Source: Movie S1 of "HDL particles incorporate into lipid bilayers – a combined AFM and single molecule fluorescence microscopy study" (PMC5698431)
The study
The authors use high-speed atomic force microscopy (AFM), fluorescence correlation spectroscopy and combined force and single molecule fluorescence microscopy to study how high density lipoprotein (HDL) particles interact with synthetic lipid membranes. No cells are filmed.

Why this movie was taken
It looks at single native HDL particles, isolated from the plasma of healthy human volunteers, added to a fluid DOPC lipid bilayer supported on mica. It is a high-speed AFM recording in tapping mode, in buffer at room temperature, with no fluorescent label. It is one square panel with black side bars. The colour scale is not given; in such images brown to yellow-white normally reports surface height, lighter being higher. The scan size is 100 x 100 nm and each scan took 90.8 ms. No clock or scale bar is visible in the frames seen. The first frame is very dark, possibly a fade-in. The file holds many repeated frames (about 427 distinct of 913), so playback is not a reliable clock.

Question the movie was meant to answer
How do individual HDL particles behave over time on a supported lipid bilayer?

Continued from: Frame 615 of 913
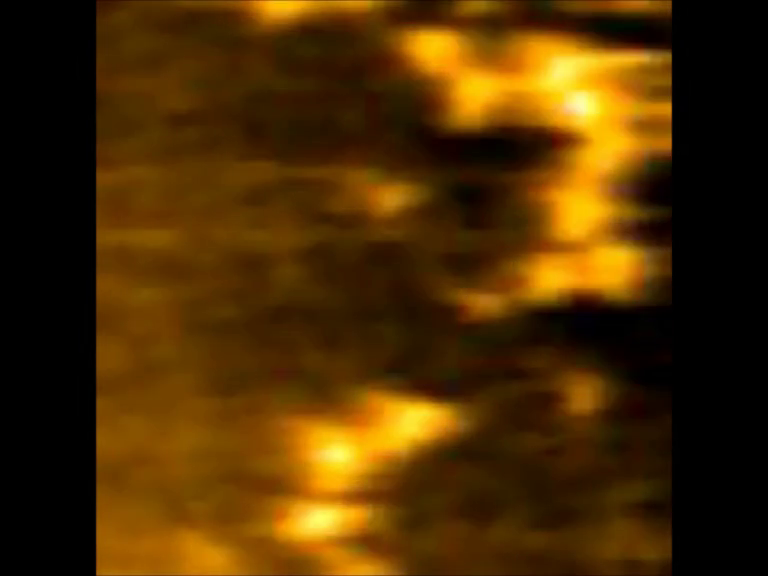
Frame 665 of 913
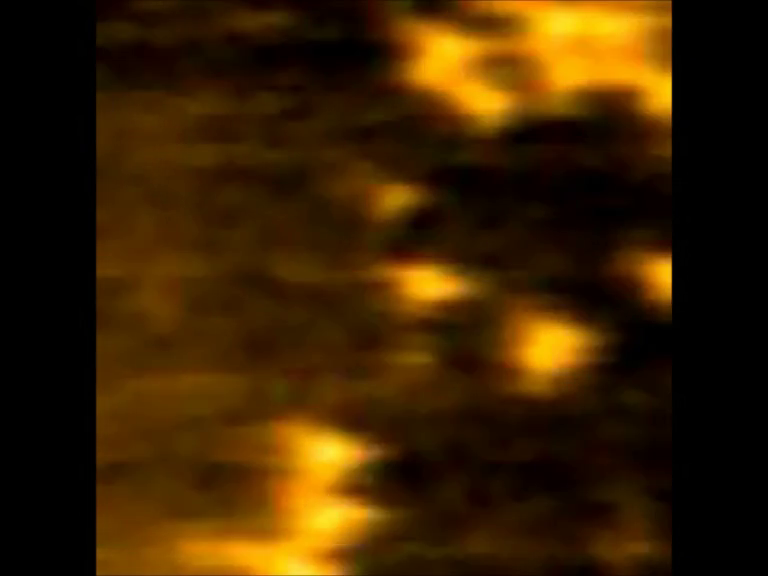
The HDL arm breaks apart link by link, while one ordinary particle stays as fixed as the low feature. The arm opens between particles, partly relinks, then empties, leaving two full-height particles on open bilayer. The inner one appears in the same scan as the outer end of the lower cluster loses a member about 11 nm away, so it probably hopped, though it could have come from the arm. It then wanders to within about 12 nm of the low feature and back without docking. A ridge briefly bridges the two open-bilayer particles at about 21 nm, probably a third particle or tip smearing, and they end about 23 nm apart with distinct outlines. Most of their moves are 2 to 10 nm per scan, which suits dragging attachments better than free lipid diffusion.

The low feature stays within about 2 nm, despite a faint second one appearing briefly beside it. One lower-cluster particle also holds within 2 nm as partners change, so site constancy alone does not imply insertion. The crowd opens and re-forms a ring around a low gap, again favouring reversible contact. Tip pushing remains possible.

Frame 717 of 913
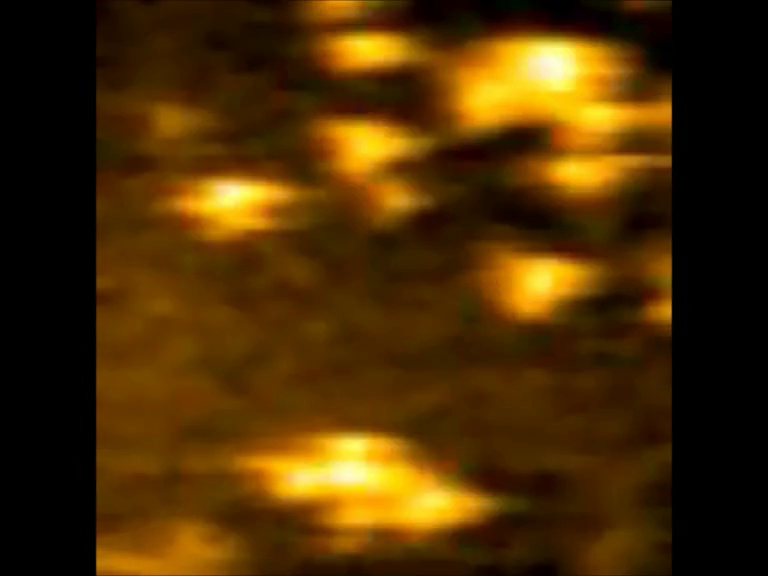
The low feature acts as a fixed docking point: an ordinary HDL particle appears to pivot around it without merging. That neighbour hops about 15 nm, pauses, then creeps from roughly 14 to 8 nm away, and finally stands on the opposite side about 10 nm off, unless a chain member replaced it. A chain from the edge briefly includes both, links to the crowd, then breaks. The low feature is hidden in the particle's shoulder in one view, but returns within 2 nm and equally low. Contact therefore seems to neither free it nor fill it with lipid, though its identity remains unresolved.

Both main members of the lower cluster shift 5 to 9 nm as the cluster turns sideways, so the hold I reported there was temporary. A full-height particle also appears on open bilayer, probably from solution or by a hop of about 20 nm. Crowd members split off, again favouring reversible contact, with tip pushing possible. The display brightens overall, so brighter peaks need not mean taller particles.

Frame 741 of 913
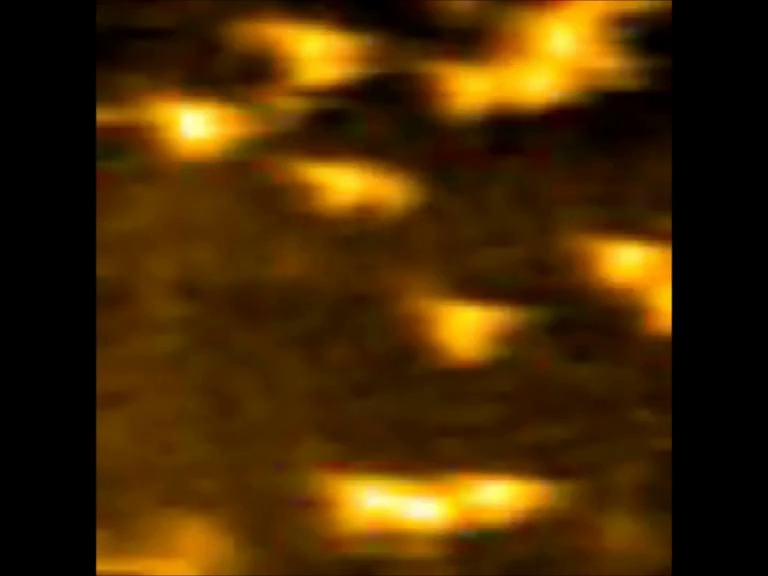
HDL particles keep swapping partners around the fixed low feature, and its ordinary neighbour works as a short-lived link to the crowd. An arm from the crowd reaches this neighbour and briefly thins to a narrow contact. After the arm lets go, the neighbour swings to the low feature's side and ends about 8 nm away. The low feature stays within about 2 nm, now mostly as the neighbour's shoulder, which again points to docking without merging.

The particle on open bilayer jitters by 1 to 6 nm per view, then appears about 15 nm away. That pattern suits a weak hold breaking and re-forming, though tip pushing could also free it. The lower cluster bends, compacts and straightens into three peaks about 9 and 13 nm apart, so its contacts are flexible but outlast this interval.

A broad, low rise beyond that cluster, cut by the scan edge, also stays in place. It could be residue, spread lipid or uneven bilayer, so I can no longer call the membrane wholly unmarked.

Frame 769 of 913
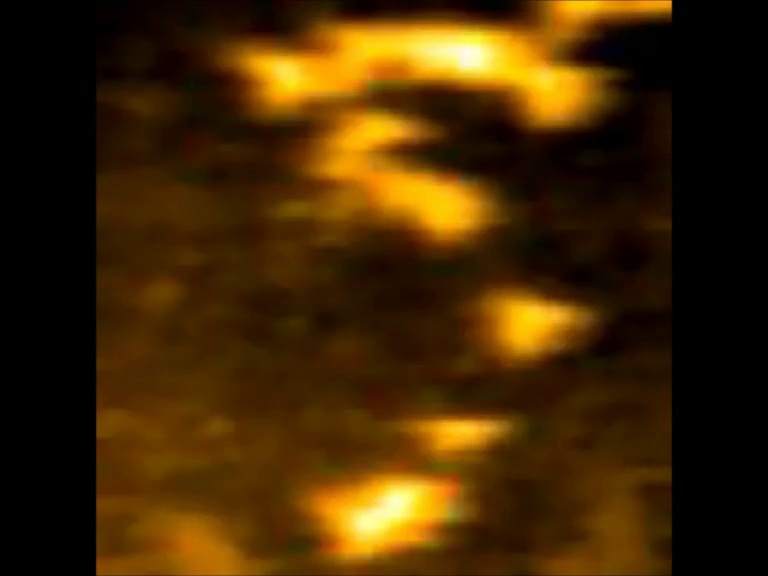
An ordinary HDL particle swings most of the way around the fixed low feature, the clearest support yet for docking at one point that works like a hinge. The neighbour starts beside it toward the left edge, then passes below it to the opposite side, staying about 7 to 10 nm away if it is one particle throughout. The low feature is seen only as this neighbour's shoulder, within about 3 nm of its site, so neither merging nor lipid transfer is evident.

The particle on open bilayer first joins the hinged neighbour through an arc for one scan, lets go, then links for a couple of scans to a pair at the edge. It releases that contact too, jitters by several nanometres and ends about 12 nm from its start, so one HDL can make and break two different contacts within about a second. The lower cluster stretches, then probably loses its end member, which appears as a thin slice about 19 nm away, so even its long-lived contacts break. The crowd reaches across and re-forms as an arch nearly 50 nm long. Weak, reversible attraction still fits best, with tip pushing possible.

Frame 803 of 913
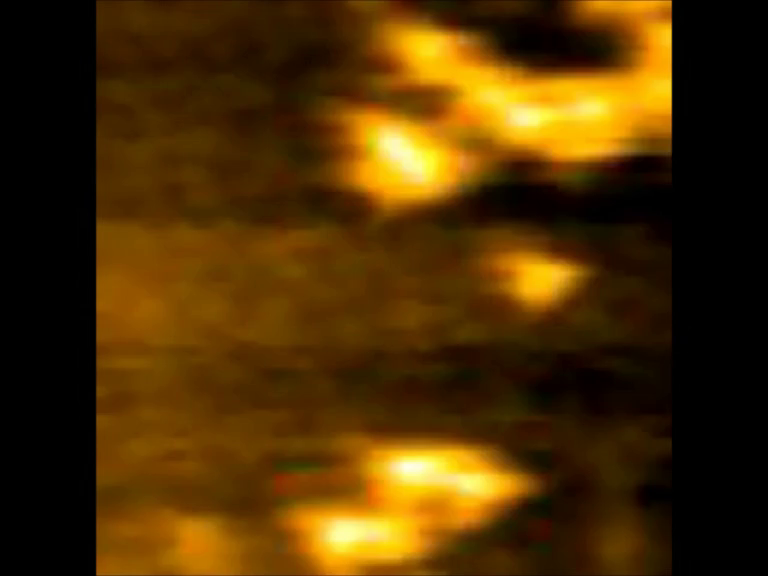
HDL particles keep docking and undocking at one place while the lower cluster stays linked, so contact lifetimes clearly differ. The former hinged neighbour, or a particle replacing it, now sits 8 to 12 nm nearer the crowd and then stays within about 5 nm, while a crowd arm joins it, lets go, and repeats, ending with a gap. The low feature is not resolved in any scan here, so it may lie under this full-height body or be gone; my hinge account is less secure.

The open-bilayer particle shifts about 7 nm, then holds within 2 to 3 nm without any partner, so pausing needs no neighbour and probably reflects its own bilayer contact.

The lower cluster regains its end member as a third peak, so that break was brief. It straightens, folds and ends bent, with peaks about 11 and 16 nm apart, favouring flexible contacts over fusion. The low rise beside it persists. Tip pushing remains possible.

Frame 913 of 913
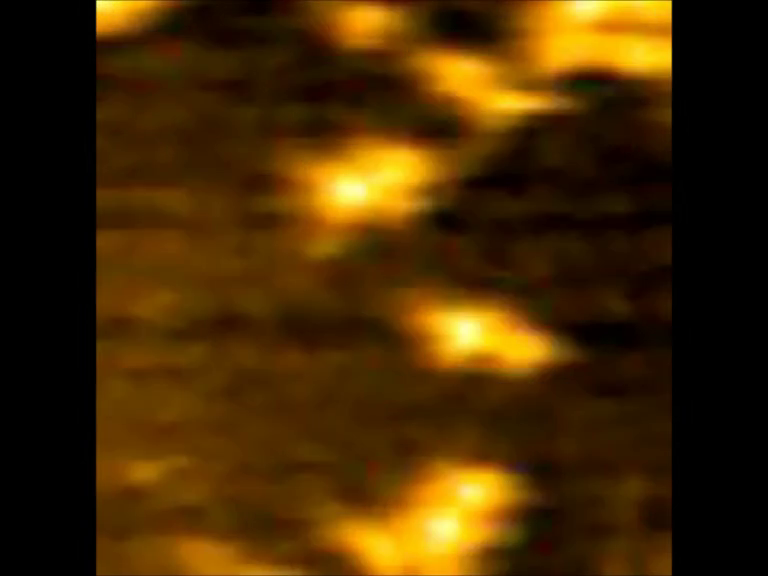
HDL particles end the movie still mobile and still distinct, held by contacts that break and re-form. The body at the upper docking site now resolves as two particles about 12 nm apart. A crowd arm reaches them and withdraws, the pair turns, and a brief arc links it to a neighbour; it ends with peaks about 9 nm apart. My single-hinged-neighbour reading was therefore too simple. Faint traces beside the pair shift by more than 5 nm, so they do not re-establish the fixed low feature.

The open-bilayer particle moves about 8 nm toward the crowd and is taken into it. Its site stays empty for well over a second, then refills within about 5 nm as a particle last seen near the edge disappears, so this is probably a replacement using the same spot. Later a touching pair lies about 15 nm away, one member at the row survivor's old site. Below, the outer cluster member separates, rejoins in a straight row about 44 nm long, then folds back to peaks about 8 nm apart. A fused particle would probably not unfold this way.

Overall, single HDL pause, hop and touch reversibly, probably through weak protein or lipid contacts, with tip pushing possible. Height images alone leave insertion and lipid transfer unresolved.

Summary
HDL particles, lipid cores belted by apolipoproteins, rest on fluid DOPC as separate bodies that pause, hop, touch and part. Repeated images are evenly spaced, so if no scans were skipped the movie spans about 39 s and 100 frames are about 4.3 s. Four members hold their sites almost throughout to frame 211 while others form short-lived chains around them. The row survivor leaves at 329 and the right-hand lower particle slips off its site between 323 and 333, but both places are later refilled, the first from about 479 to 589 and the second repeatedly from 357. The isolated particle never leaves: between frames 445 and 447 it drops in one step to about 60 per cent of its contrast, with no neighbour within about 25 nm, and stays low at that site until at least about 740, being unresolved from 803. The left-hand lower particle shifts about 6 nm at 553 and loses that spot by about 609. A crowd keeps opening and re-forming, and pairs still show separate peaks at 913.

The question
Largely answered for motion, not for insertion. Particles alternate between holding, in some cases for 10 s or more, and moving. Held ones spread at about 1 nm² per second or less, and mobile ones mostly at about 5 to 20 by rough tracking; the recording's own legend gives 8.4 nm² per second for a mobile 60 per cent and checks per cent immobile. Both are around 100,000-fold slower than DOPC lipid. Particles dock, pivot and separate without visible lasting fusion to each other (frames 109 to 289, 803 to 913). Hops of 10 to 20 nm in one scan exceed this slow diffusion, so they may be brief detachment or mistaken identity. Steps along and across the fast scan direction are equally large and unbiased, and the legend reports no effect of scan speed, so tip dragging is unlikely to drive most motion. Height without a scale cannot prove insertion or lipid transfer.

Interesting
1. Places, not only particles, hold HDL. After particles left, the row survivor's and right-hand lower sites were reoccupied within about 2 to 4 nm (479 to 589; 357 onward), and an open-bilayer spot was occupied at 345 to 375, 775 to 803 and 849 to 881. After frame 345 the first two rank in the top 2 per cent of positions for occupancy. Confidence is moderate to high; bilayer defects or mica contact are likely, and a softer or polymer-cushioned support would test this.

2. The one-scan height loss at 445 to 447 happens in place, away from contacts, and does not progress. Partial insertion, collapse or loss of lipid would fit, as would exchange for a small HDL. Confidence is high in the step, low in its cause. The companion movie shows a lipid dye and labelled cholesterol, but not labelled cholesteryl ester, spreading from HDL pressed onto DOPC, and other work reads immobile HDL on fluid membranes as fused and the confined rest as attached (PMC11677176). Calibrated height with separately labelled apolipoprotein A-I and lipid would decide.

3. Particle chains bend and pivot with peaks about one diameter apart, suggesting flexible surface contacts that keep lipid shells separate. Confidence is moderate; vary salt, particle density and tapping force, and compare protein-free lipid particles.

